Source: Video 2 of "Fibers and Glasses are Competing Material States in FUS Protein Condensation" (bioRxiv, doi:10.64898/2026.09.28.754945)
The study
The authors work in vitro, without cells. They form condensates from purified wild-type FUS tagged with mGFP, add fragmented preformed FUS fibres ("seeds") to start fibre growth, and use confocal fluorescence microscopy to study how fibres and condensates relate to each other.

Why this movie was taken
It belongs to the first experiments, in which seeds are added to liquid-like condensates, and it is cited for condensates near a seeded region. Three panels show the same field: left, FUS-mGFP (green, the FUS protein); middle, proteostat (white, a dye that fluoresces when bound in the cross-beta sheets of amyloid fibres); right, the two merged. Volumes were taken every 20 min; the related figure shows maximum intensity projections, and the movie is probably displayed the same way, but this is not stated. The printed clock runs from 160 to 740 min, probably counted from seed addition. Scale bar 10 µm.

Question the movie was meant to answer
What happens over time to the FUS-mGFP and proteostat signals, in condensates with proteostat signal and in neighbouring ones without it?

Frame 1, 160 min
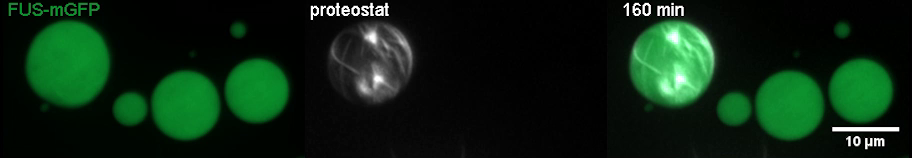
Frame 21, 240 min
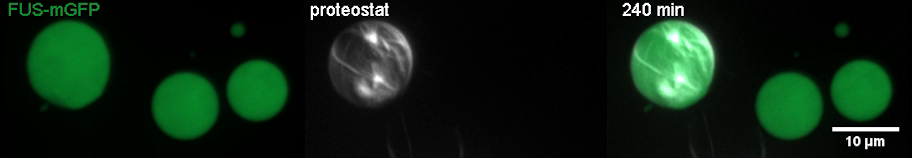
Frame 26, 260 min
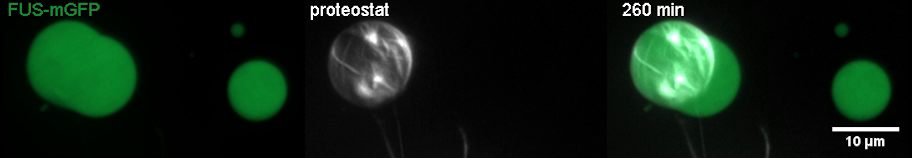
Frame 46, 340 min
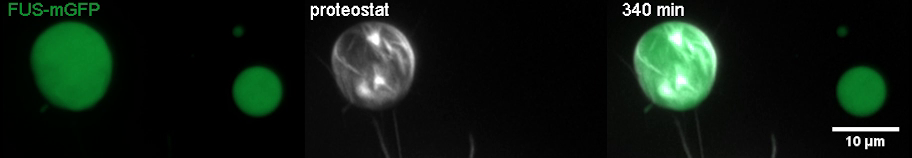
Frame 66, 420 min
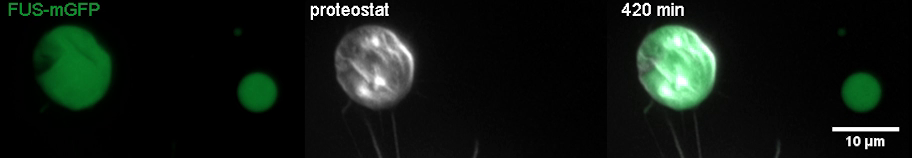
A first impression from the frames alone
Both droplets that moved joined the more distant fibre-containing condensate, not the closer liquid droplet. Seen: at 160 min the small droplet lies well under 1 µm from the large liquid neighbour beside it and roughly 3 µm from the fibre host, yet by 180 min it has joined the host. At 240 min that large neighbour lies roughly 1-1.5 µm from the next liquid droplet and about 7 µm from the host, yet at 260 min it too is on the host (my rough readings). Known: random motion makes encounter with the nearest droplet more likely. Inference: something directed both moves, such as invisible thin fibres pulling in, a FUS gradient around the growing fibres, or flow. Two events can still be chance.

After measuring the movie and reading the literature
Droplets jump to fibre-bearing droplets, skipping nearer ones
In this movie both liquid FUS droplets that moved (2 of 2) jumped within 20 minutes onto a droplet full of growing amyloid fibres although another liquid droplet was closer; the source paper already marks these same two jumps as directed motion towards fibre growth, and what pulls them is untested.

Seeded FUS fibres turn one condensate in this field into a proteostat-bright host; beside it lie liquid droplets without amyloid signal. The first reader noticed that two of them joined the host although another liquid droplet was closer. That is correct, 2 of 2. At 160 min the small droplet was 0.77 µm from its liquid neighbour and 2.80 µm from the host; by 180 min it bulged from the host. At 240 min the middle droplet was 1.63 µm from the next liquid droplet and 7.33 µm from the host; by 260 min it was on the host. The other droplets barely moved, so stage drift does not explain it.

The middle droplet shifted only about 0.07 µm in 80 min, then crossed at least 7.3 µm within one interval. A steady gradient alone predicts gradual drift, so release from the surface probably has to be added (inference).

Two events can be chance, so I counted others. In Movie 5, with fresh condensates, 21 amyloid-negative droplets disappear. For 15 the host was already the nearest candidate, so they do not test the claim. Six had a nearer liquid droplet that stayed; none of those six grew, although merging would have raised their radius by 5-64%. Two of the six are weak, leaving four clean cases. Summed volume shifts from negative to positive condensates, but individual destinations were not tracked and seeds landing on droplets add to the shift. Movie 6 does not support the claim: eight droplets vanish, mostly without a visible host gain, so vanishing alone is not capture. Movie 7 has two losses. Apparent weakening with ageing is therefore untested. I could not view the unseeded control; the paper's text says it shows no directed motion.

The cause is untested. A FUS gradient around the fibre sink is my preferred reading, in line with BSA condensates that swim towards dissolving conditions or stay pinned. The main rival is capillary pull by fibres: a faint tuft points roughly at the middle droplet at 240 min but spans about a third of the gap, and thinner fibres are not excluded. Local flow was not measured.

The finding is not new relative to its source. The paper says condensates near fibre growth suddenly show directed motion, suggests diffusiophoresis, and draws arrows on exactly these two droplets. What I did not find there is the skipped nearer partner, any count of destinations, or the standstill before the jump. These are small refinements, visible in the published figure and movies; faster imaging with tracer beads would be needed to say what moves the droplets.

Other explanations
1. Fibre contact and capillary pull-in (about 30%). For: a faint proteostat tuft on the host's right side at 240 min at about 10°, the middle droplet lying at 20° (ring intensity 9.0 against 5.5-6.6 nearby), covered by the droplet at 260 min; another fibre tip from below reaches the middle droplet's lower edge. Against: the tuft is about 2-2.5 µm across a 7.3 µm gap; no bridge seen for the small droplet at 160 min. Fibres below detection are not excluded.
2. Chance after detachment (about 12%). For: only two events here (1D gap-ratio estimate about 0.2 x 0.2), and Movie 6 shows droplets disappearing with no known destination. Against: 0 of 6 nearer liquids gained in Movie 5.
3. Local flow or disturbance (about 8%). For: several Movie 5 losses fall in the same 40-60 min interval. Against: other droplets and specks stay put here. Untested without tracers.
4. Dissolution with host gain elsewhere (<2%). Against: discrete round bulges on the host.
5. Liquid pairs resist coalescence or are pinned, so the nearer partner was never available (can coexist). Pairs at a 1-1.6 µm gap stayed apart for 80 min.

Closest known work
Source preprint 10.64898/2026.09.28.754945 (read): the same two events and the same proposed cause.
Nearest other paper opened: PMC11082165, Jambon-Puillet 2024 (passages; source ref. 29). BSA droplets swim towards conditions favouring their dissolution, active droplets swim towards each other and coalesce, droplets stay pinned on an adhesive surface. Same: gradient-driven capture and pinning. Differs: enzyme-made solute gradient, µm/s speeds, no amyloid sink.
PMC10431715, Piroska 2023 (opened, passages): fibrils act on alpha-synuclein condensates in cells; no directed capture in the passages read.
PMC11223496 and PMC10402192 (diffusiophoresis of condensates): search openings only, not opened.
Left as new: only the count showing that nearer liquids are skipped (2 here, 4 clean in Movie 5) and the standstill before the jump.

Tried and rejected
Stage drift: rejected by neighbour positions. Repeated frames: present but harmless. Fibre bridge: only a short tuft before the second jump. Hidden growth of nearer liquids: first tested at +8%, too coarse for small mergers, so rerun against the expected merged radius: 0 of 6 (Movie 5), 0 of 4 (Movie 6), 0 of 1 (Movie 7). The size test does find growth where it exists: four Movie 5 droplets that turned proteostat-positive grew, and Movie 7 has 2 steady steps above +5% in 460, so liquid-liquid growth may occur there. Corrections: the first count (22 lost, 9 passing) used a proteostat cut-off of 40 that missed a weakly stained host and its partner; at 20 it is 21 and 6. My earlier reading that Movie 6 repeats the effect and that capture fades with ageing is withdrawn as unproven. The automatic count uses watershed on projections and an assumed 6.3 px/µm in Movie 6.

